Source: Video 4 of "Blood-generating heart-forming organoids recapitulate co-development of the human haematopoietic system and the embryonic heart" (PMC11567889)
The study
The authors change their protocol for heart-forming organoids, made from human pluripotent stem cell aggregates embedded in Matrigel and treated with CHIR99021 and IWP2, by adding BMP4, bFGF, VEGF and blood-promoting cytokines at set times. They then examine which tissues form and how the heart muscle part functions.

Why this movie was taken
It is part of the functional check of the heart muscle in organoids made with the modified protocol. One whole living organoid is filmed by fluorescence microscopy in a single panel. Green is eGFP from the NKX2.5–eGFP transgene of the human embryonic stem cell line hES3 NKX2.5–eGFP; it marks cardiomyocytes and makes the myocardial layer visible. It is not a calcium indicator, and no calcium dye is mentioned for this movie. The age of this organoid, the frame interval and the playback speed are not stated. 83 frames. Scale bar 500 µm.

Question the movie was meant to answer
Does the eGFP-marked tissue move over time and, if so, where and in what spatial pattern?

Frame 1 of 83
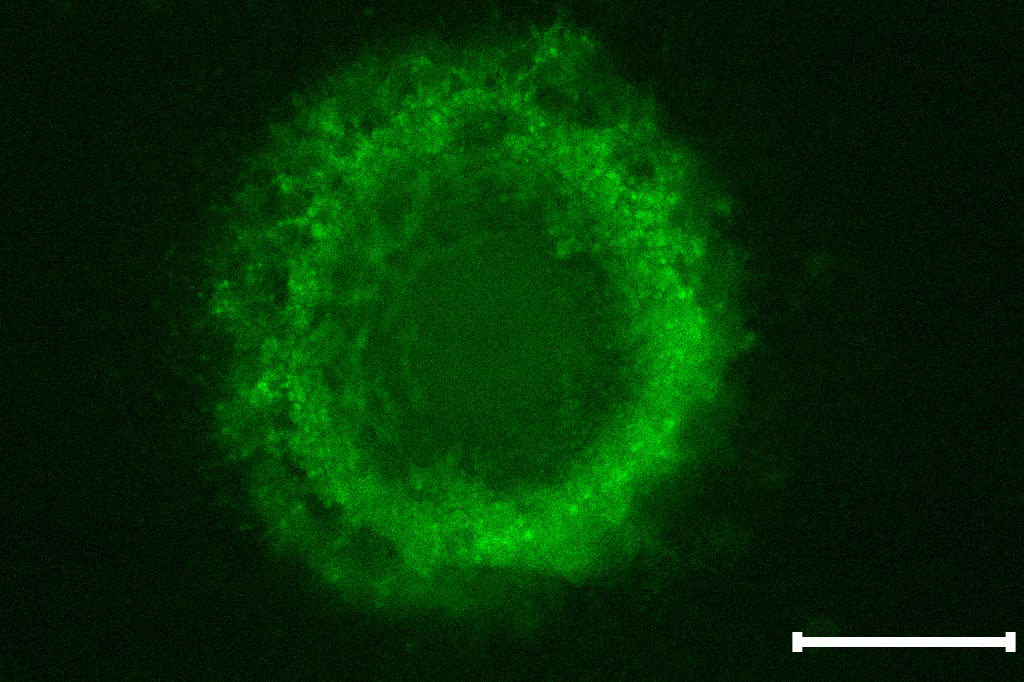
Cardiomyocytes form a closed ring of muscle around a core with little NKX2.5–eGFP signal in this living organoid. The ring is about 1.2-1.3 mm across, and the dim core is roughly 0.6 mm. From earlier work on heart-forming organoids, CHIR99021 first activates WNT signalling to induce mesoderm, then IWP2 blocks it so that the mesoderm becomes cardiac. In those organoids a dense myocardial layer surrounds an inner core containing foregut endoderm-like tissue and vessel-like cells. Looser eGFP-positive and eGFP-negative cells cover the muscle, with mesenchymal tissue outermost (PMC8192303). The core and any outermost tissue are unlabelled here, so their identities are inferred.

The muscle is uneven. Along one arc the cardiomyocytes pack into a dense, continuous band, and near one end of it a small knob of eGFP-positive cells projects into the core. On the opposite side they form a looser mesh of bright clusters with dark gaps, probably holding eGFP-negative cells or spaces.

Such cardiomyocytes normally beat spontaneously: an action potential spreads through gap junctions, calcium enters the cytosol, and sarcomeres shorten. The movie asks whether this ring moves as one coupled muscle, in patches or not at all. Because eGFP reports cell identity, not calcium, contraction must be read from tissue displacement. A single frame cannot show whether the muscle is relaxed or contracted, so this serves as the reference position.

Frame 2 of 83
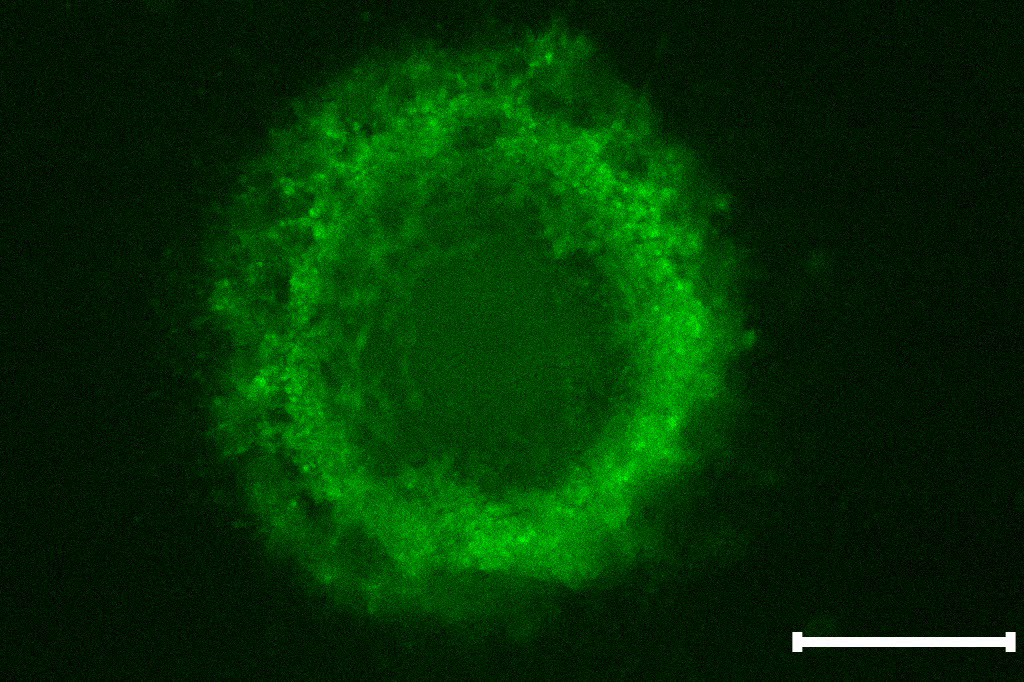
The muscle ring changes shape, with the far end of the dense band (away from the knob) lengthening while the looser mesh shortens. Cardiomyocytes where band and mesh meet slide outward and along the ring into the mesh by roughly 15-25 µm. On the other side of the mesh, the arc leading to the knob slides toward it by a similar 15-20 µm. Because tissue converges from both sides, the mesh becomes about 4% shorter along the ring, while the far end of the band stretches by about the same amount. A cluster partway along the band hardly shifts, so the organoid has not simply drifted.

Two explanations fit. Cardiomyocytes in the mesh may be contracting and pulling both neighbours in. Alternatively, the far end of the band may be relaxing after a beat, its elastic recoil pushing a slack mesh together. In a closed ring, shortening in one arc must be matched by lengthening elsewhere unless the whole ring narrows, so two frames cannot separate these. Return of this tissue to its starting position would support beating; continued displacement would favour slower remodelling.

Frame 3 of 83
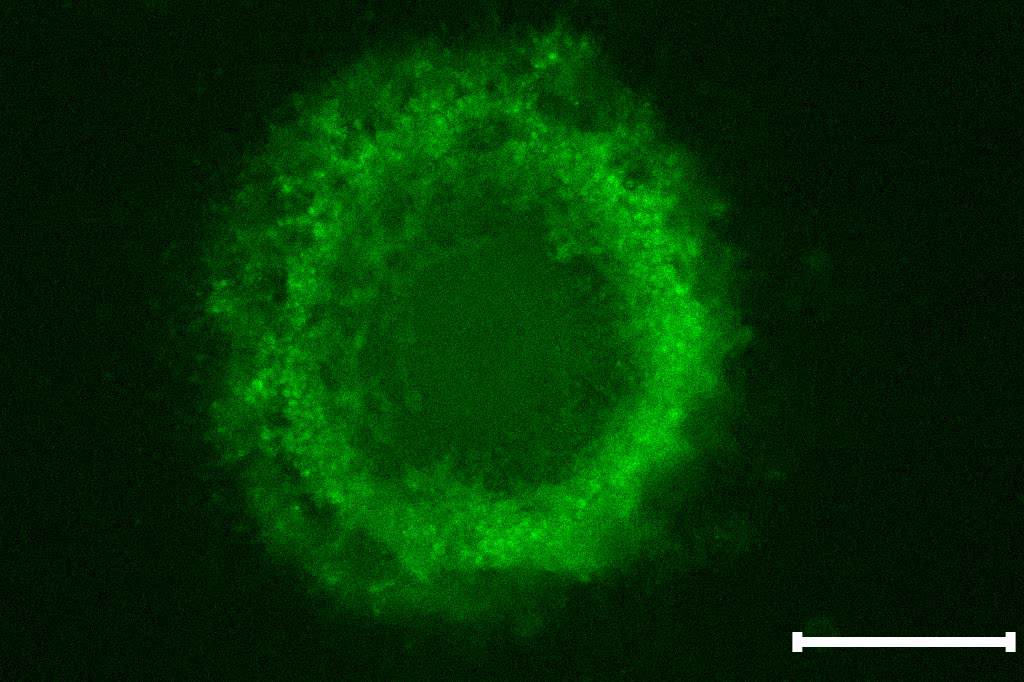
Shortening now moves to the arc around the knob, which contracts by roughly 6-7% along the ring. Muscle slides into this arc from both sides: cells across the far half of the dense band move toward the knob by roughly 20-30 µm, while the looser arc beyond the knob moves toward it from the opposite direction by about 24 µm. The knob itself shifts by only about 14 µm. This convergence marks the knob arc as the likely place where sarcomeres are shortening.

The rest of the ring is stretched to match. The far end of the band lengthens by a further 2% or so, its cells being towed rather than shortening themselves, and the mesh relengthens by about 3% as its clusters shift 5-10 µm. The ring barely changes in total length and the core does not clearly narrow, so this is a local pull rather than a squeeze by the whole muscle.

The mesh was the shortest sector one frame earlier and the knob arc is now, so different arcs reach their shortest length at different times. Return of this arc is still needed to establish a beat.

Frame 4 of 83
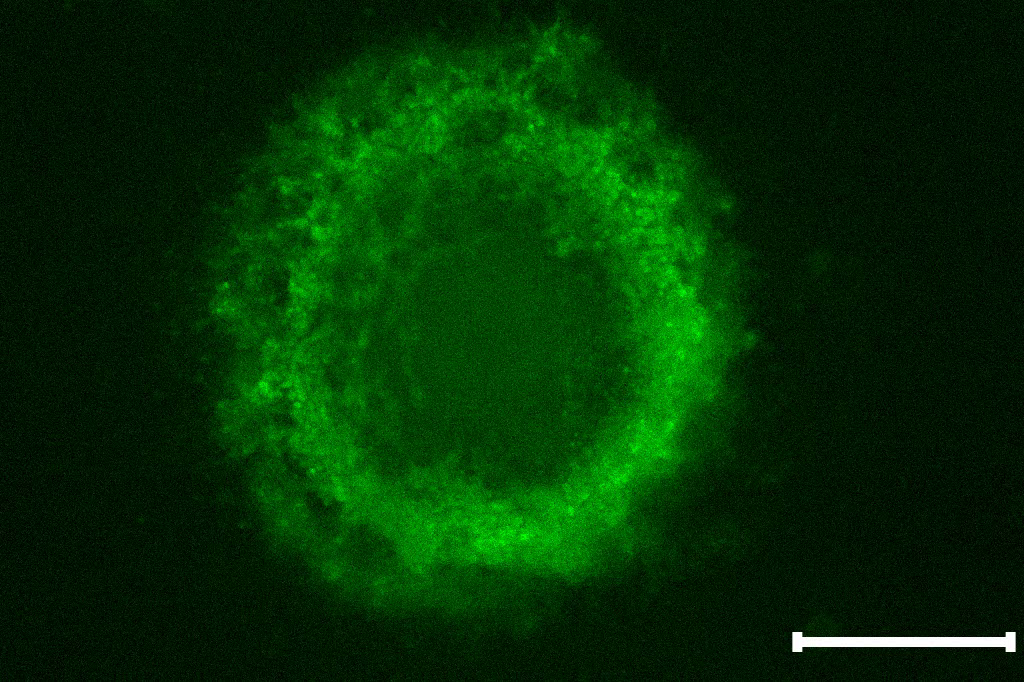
The contraction now appears to pass from the knob arc to the far end of the dense band. The knob arc relengthens by about 6%, while the far end, stretched in frame 3, shortens by about the same amount. Cells between them slide back along the ring, away from the knob and into the far end, by roughly 20-30 µm. The neighbouring mesh is drawn inward by roughly 10-13 µm, so its movement is at least partly a passive response to this pull.

The tissue has also returned close to its frame 1 position, with most landmarks only about 4 µm away, compared with about 13 µm after the first interval. This recovery establishes a cycle of about three frames and strongly favours beating over remodelling, although one cycle does not prove rhythm.

Within the cycle, the sector at its shortest was the mesh in frame 2, the knob arc in frame 3 and the far end of the band in frame 4. These sectors adjoin in turn around the ring, which suggests a contraction travelling round it. Some mesh shortening could instead be recoil from the band, and displacement alone does not show excitation.

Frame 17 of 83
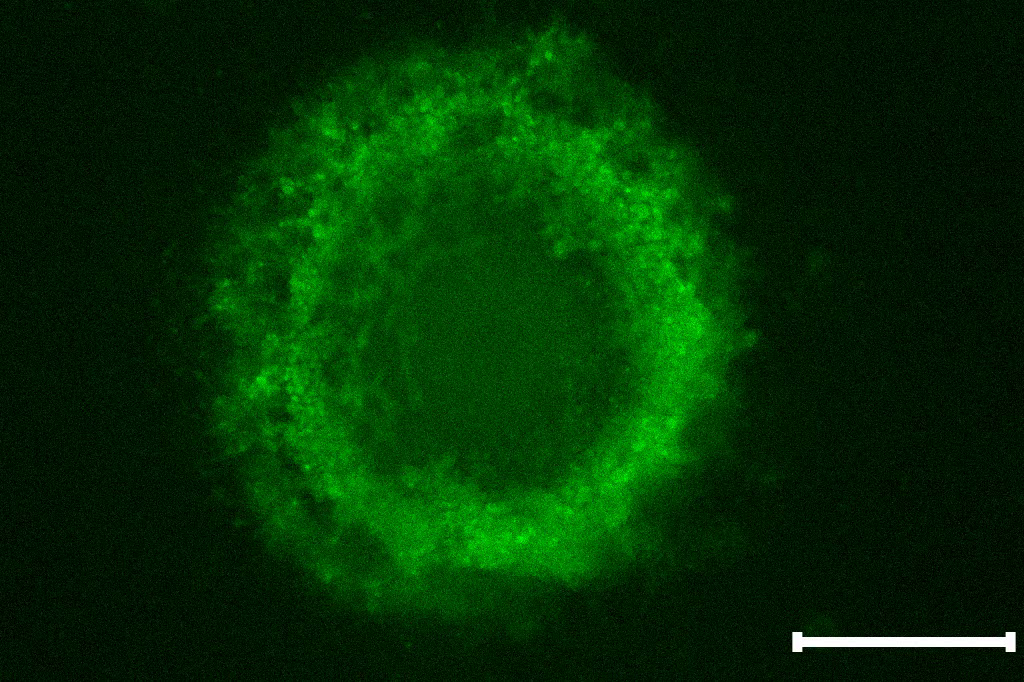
The cardiomyocytes keep beating in a repeating circular order, without lasting change to the muscle ring. In each three-frame cycle since frame 4, the far end of the dense band is shortest first, then the mesh, then the knob arc, before the far end again. Frame 17 catches the mesh at its shortest. It therefore differs from frame 4, when the far end of the band was contracted, by about 10 µm at most landmarks and up to 18 µm. That difference is one step of the beat, not remodelling: against frame 14, one cycle earlier, landmarks lie within about 2 µm.

A one-way order around a closed ring is what a circulating wave would produce, each arc re-exciting the next. Rings of human stem cell-derived cardiomyocytes can sustain such re-entrant waves spontaneously (PMC7070090). The alternative is a pacemaker near the knob whose wave sweeps the dense band, with the mesh squeezed by recoil. Three samples per cycle do not exclude this, and a cycle much faster than the frame rate could also reverse the apparent direction.

Recovery is expected when calcium leaves the cytosol, cross-bridges release and tissue recoils, none measured here. Without a frame interval, no beat rate can be given.

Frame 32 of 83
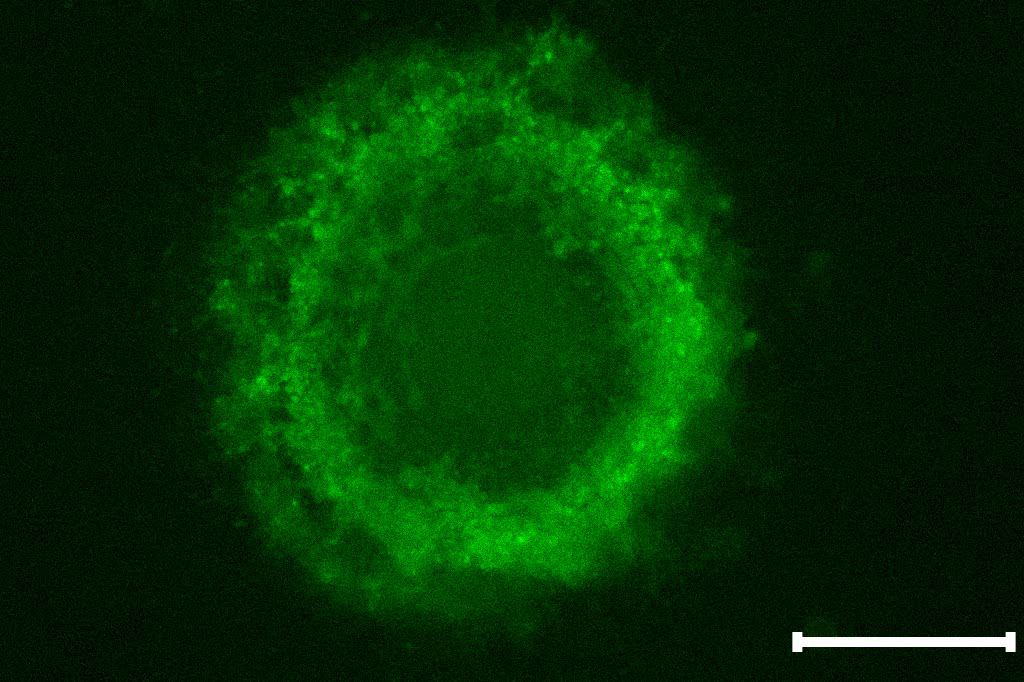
The cardiomyocytes have completed five more cycles since frame 17, all in the same order: knob arc, far end of the dense band, then mesh. Frames 17 and 32 fall at the same step, with the mesh shortest, and landmarks agree within about 2 µm. The muscle is therefore neither stretching nor compacting, and the cycle remains regular relative to the frames.

In the latest beat, the knob arc shortens in frame 30 and tows the far half of the dense band toward it by roughly 25 µm. By frame 31 much of that displacement has reversed as the far end shortens in turn. In frame 32 the far end relengthens and the mesh narrows by about 4%, tissue entering it from both sides.

Parts of the mesh near the band slide 12-17 µm, but clusters further round move only about 2-7 µm. The mesh also changes length by about half as much as the dense band. It may hold fewer or less aligned cardiomyocytes, be tethered to matrix, or be shortened passively as the band recoils. Its repeated place in the sequence supports the circular order but does not prove that excitation crosses it.

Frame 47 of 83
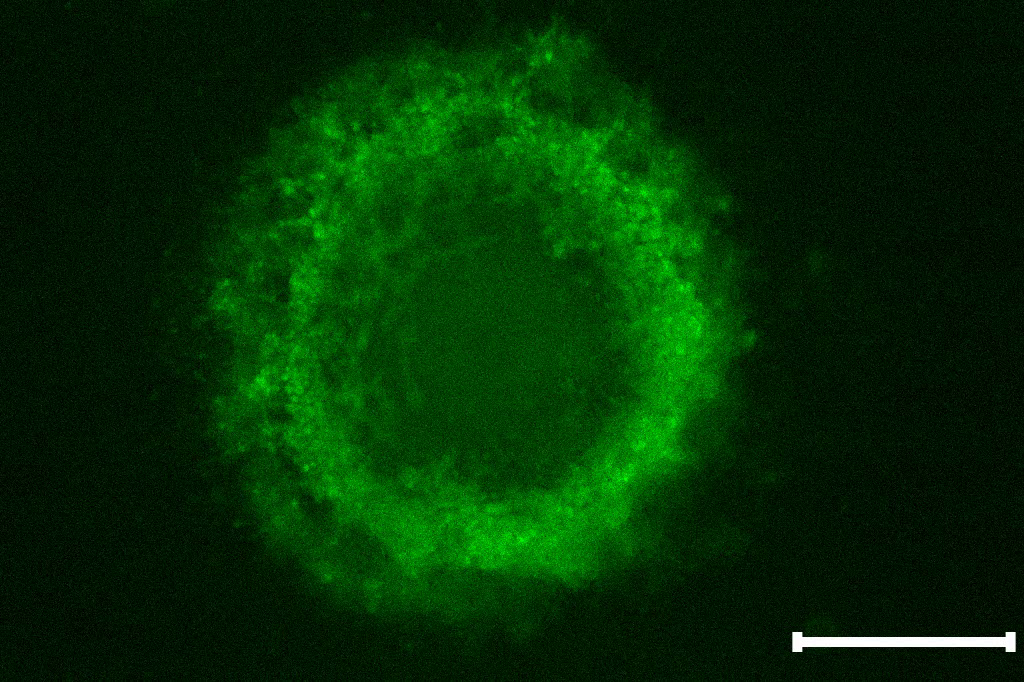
The cardiomyocytes continue the circular beat through another five cycles, and frame 47 matches frame 32 to within about 3 µm. Both frames fall where the mesh is shortest, so the match shows stable architecture at one step of the beat rather than a fully relaxed ring.

In the latest cycle, the knob arc shortens in frame 45, drawing the far half of the dense band toward it by roughly 25-30 µm. The far end then shortens in frame 46 as those cells swing back, and the mesh narrows in frame 47. No sampled frame finds the ring at rest: whenever one sector relengthens, another is shortening. Continuous hand-over of this kind is expected of a wave that circulates, whereas a ring paced from one site would usually pause between beats, although a fast pacemaker could leave no visible pause.

The order has not reversed or skipped in any cycle so far, which suggests one-way conduction with a fixed path. Tissue ahead of such a wave must recover excitability before it returns, but eGFP cannot show this. Coarse sampling still prevents measurement of wave speed or the duration of each contraction.

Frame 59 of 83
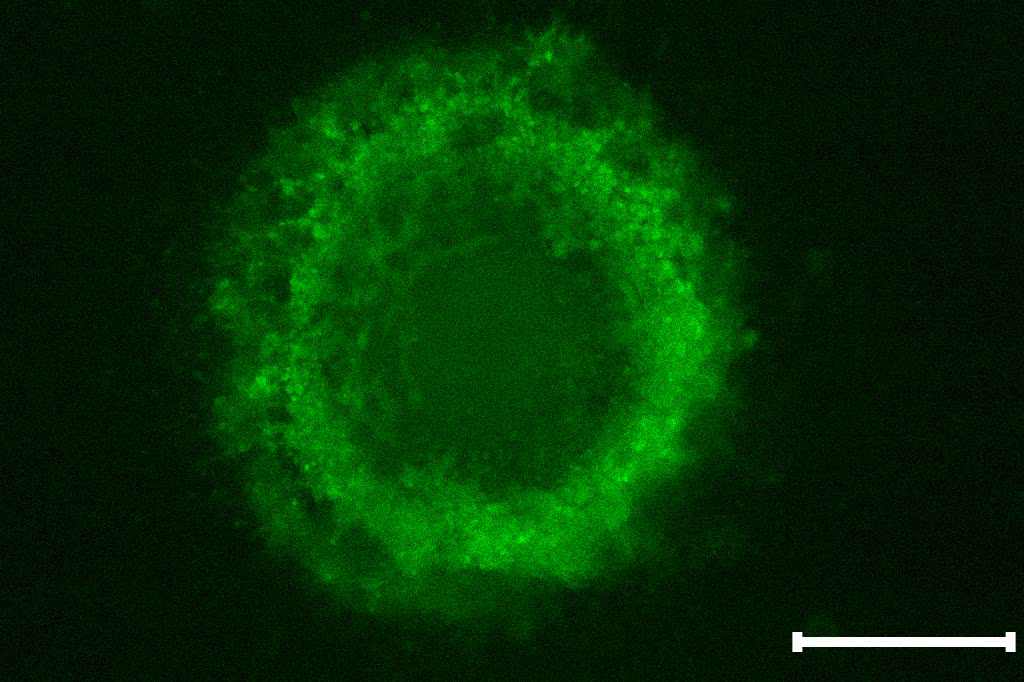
The cardiomyocytes are still contracting in circular order, with four more cycles completed and frame 59 within about 3 µm of frame 47 at the same step of the beat. The NKX2.5–eGFP pattern is unchanged, so neither lasting contracture nor stretching is evident.

The latest beat shows the difference between shortening and towing. In frame 57 the arc around the knob shortens by 7%, and cells in the far half of the dense band slide toward it by roughly 25 µm. Those towed cells are themselves spread apart, by about 3%, while the knob moves about 13 µm. In frame 58 the pattern changes over: the knob arc relengthens and the far end of the band shortens by about 6%. Its swing back is therefore more than elastic recoil of the knob arc, because the cells there draw closer together than their average spacing. Frame 59 then finds the far end relengthened and the mesh narrowed.

Thus the dense band does not act as one unit. Its two ends shorten about one frame apart, as expected if excitation takes an appreciable part of the cycle to travel along it. Slow conduction is common in immature cardiomyocytes, but it is not measured here.

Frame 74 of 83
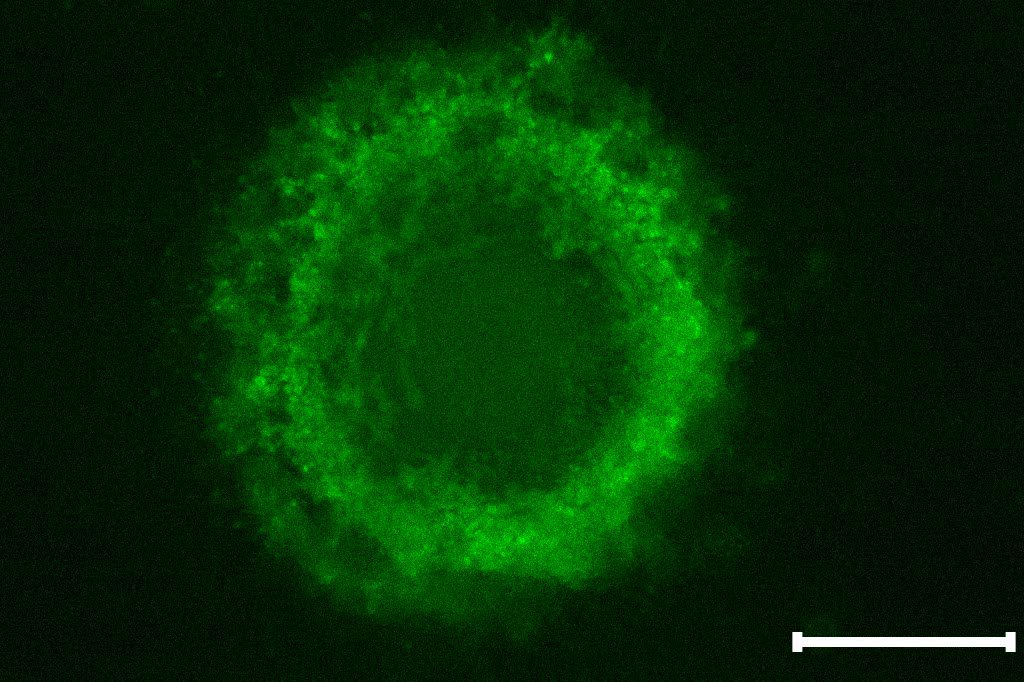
The cardiomyocytes have added five more cycles in the same order, and frame 74 again finds the mesh at its shortest. Landmarks lie within about 5 µm of frame 59, with most only 3 µm away, a slightly larger offset than in earlier same-step comparisons. The beat has probably been sampled at a slightly different moment, rather than the tissue being remodelled, since the length changes in each sector are as large as before.

The latest beat runs as expected: the knob arc shortens in frame 72, the far end of the dense band in frame 73 and the mesh in frame 74. Across the cycle, local muscle length varies by about 7% in the dense band but only about 3% in the mesh. Because the shortened sector moves on while others lengthen, the area enclosed by the ring hardly changes. A circulating contraction of this kind kneads the ring rather than squeezing the core concentrically, and would probably be a poor pump.

The mesh could be excited yet too sparse, disorganised or restrained to shorten strongly, or it could be compressed by its neighbours. Calcium or voltage imaging would be needed to separate these.

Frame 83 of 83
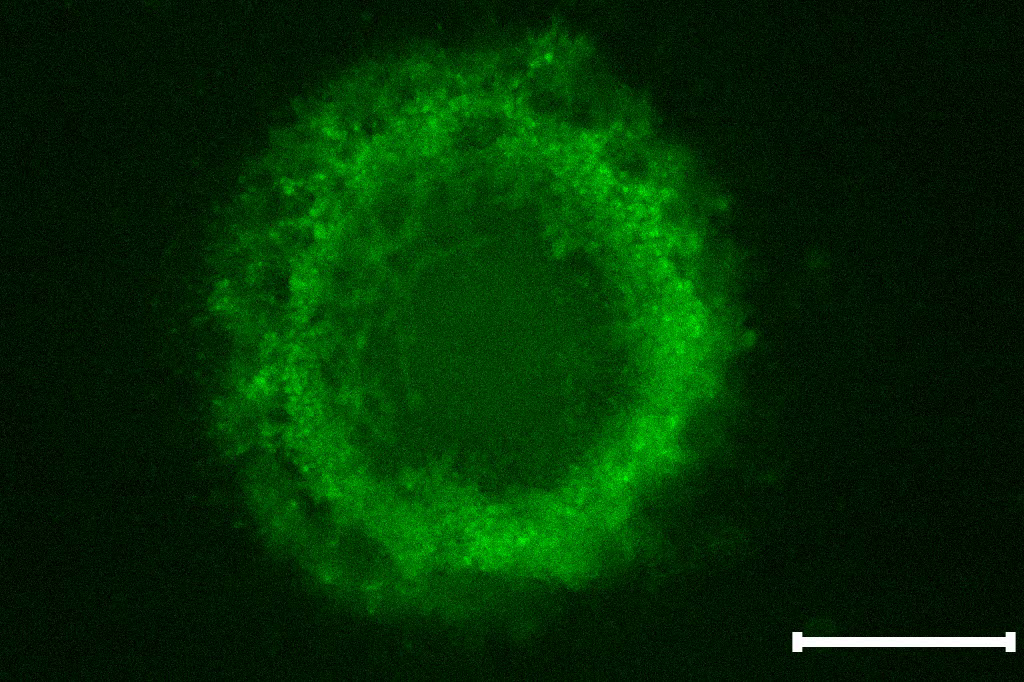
The cardiomyocytes complete the last cycles in the same circular order: the knob arc shortens in frame 81, the far end of the dense band in frame 82 and the mesh in frame 83. The ring ends within about 2 µm of both frame 74 and frame 2, which fall at the same step, so sustained beating has not visibly reshaped it.

Across the movie, the NKX2.5–eGFP muscle moves in about 27 regular cycles, with the shortened sector passing round the ring once per cycle. Every cycle follows the same direction at this sampling. Motion is largest in the dense band and the arc beside the knob, and smaller in the mesh. The enclosed area stays nearly constant, so the organoid does not contract as an even squeeze.

A wave of contraction circulating around the closed ring is the best explanation. Because the mesh shortens weakly and nearly all at once, it may instead be squeezed by recoil after a wave has swept the dense band. The frames do not establish electrical re-entry, the true beat rate or whether fluid moves. The stable eGFP pattern supports lasting tissue organisation, but gives no measure of calcium or force.

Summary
The organoid is a ring of NKX2.5–eGFP cardiomyocytes, about 1.2-1.3 mm across, around a dim, unlabelled core. It beats throughout the movie, with one cycle every three frames, about 27 cycles in all. Shortening passes round the ring in a fixed order. The arc beside the knob shortens by about 7% in frame 3, drawing muscle in from both sides by 20-30 µm. The far end of the dense band shortens in frame 4 as the knob arc relengthens, and the mesh narrows by about 3-4% in frame 5. The same order holds in every cycle to frame 83. No sampled frame shows the ring at rest, and frames one whole cycle or more apart mostly match within a few micrometres, so beating does not visibly remodel the tissue.

The kymograph, through the arc beside the knob, shows the same three-frame repeat. Real time is unknown, and a much faster cycle sampled this coarsely could look slower or appear to run the other way.

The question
Yes, the eGFP-marked muscle moves, and the pattern is circular. The sector at its shortest goes from knob arc to far end of the dense band to mesh and back to the knob arc, about one third of a turn per frame. Movement is mostly along the ring, largest in the dense band and the arc beyond the knob, and smaller in the mesh. The enclosed area stays within about 0.3%, so this is neither synchronous squeezing nor whole-organoid drift. In another eGFP organoid from this study, which beats from an initiation point, one side shortens while the other is stretched and long pauses separate beats; no circular order appears. Whether excitation truly re-enters, the beat rate in real time and any fluid pumping remain unanswered, because eGFP reports neither calcium nor voltage.

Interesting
First, a self-sustaining re-entrant wave would explain the one-way order and lack of pause. Such waves arise spontaneously in rings of human stem cell-derived cardiomyocytes (PMC7070090), and circular beating is described as typical in earlier heart-forming organoids (PMC8192303). I am confident of the mechanical order, but only moderately so of re-entry. Faster calcium or voltage imaging, or cutting the ring at one point, would test it: cutting should stop a circulating wave but not a pacemaker.

Second, the mesh changes length by only about 3-4% per cycle, half as much as the dense band, and narrows nearly all at once. It may conduct and contract weakly, or be compressed as the band recoils within a ring of nearly fixed length. Confidence in the difference is high, in its cause low; calcium imaging of the mesh, with sarcomere and connexin-43 staining, would separate these.

Third, the two ends of the dense band shorten about a frame apart, although the muscle between them is continuous. If this is conduction, the wave takes roughly a third of a cycle to travel along the band, but mechanical towing blurs the timing. Confidence is moderate; local pacing with a known frame interval would give the speed.

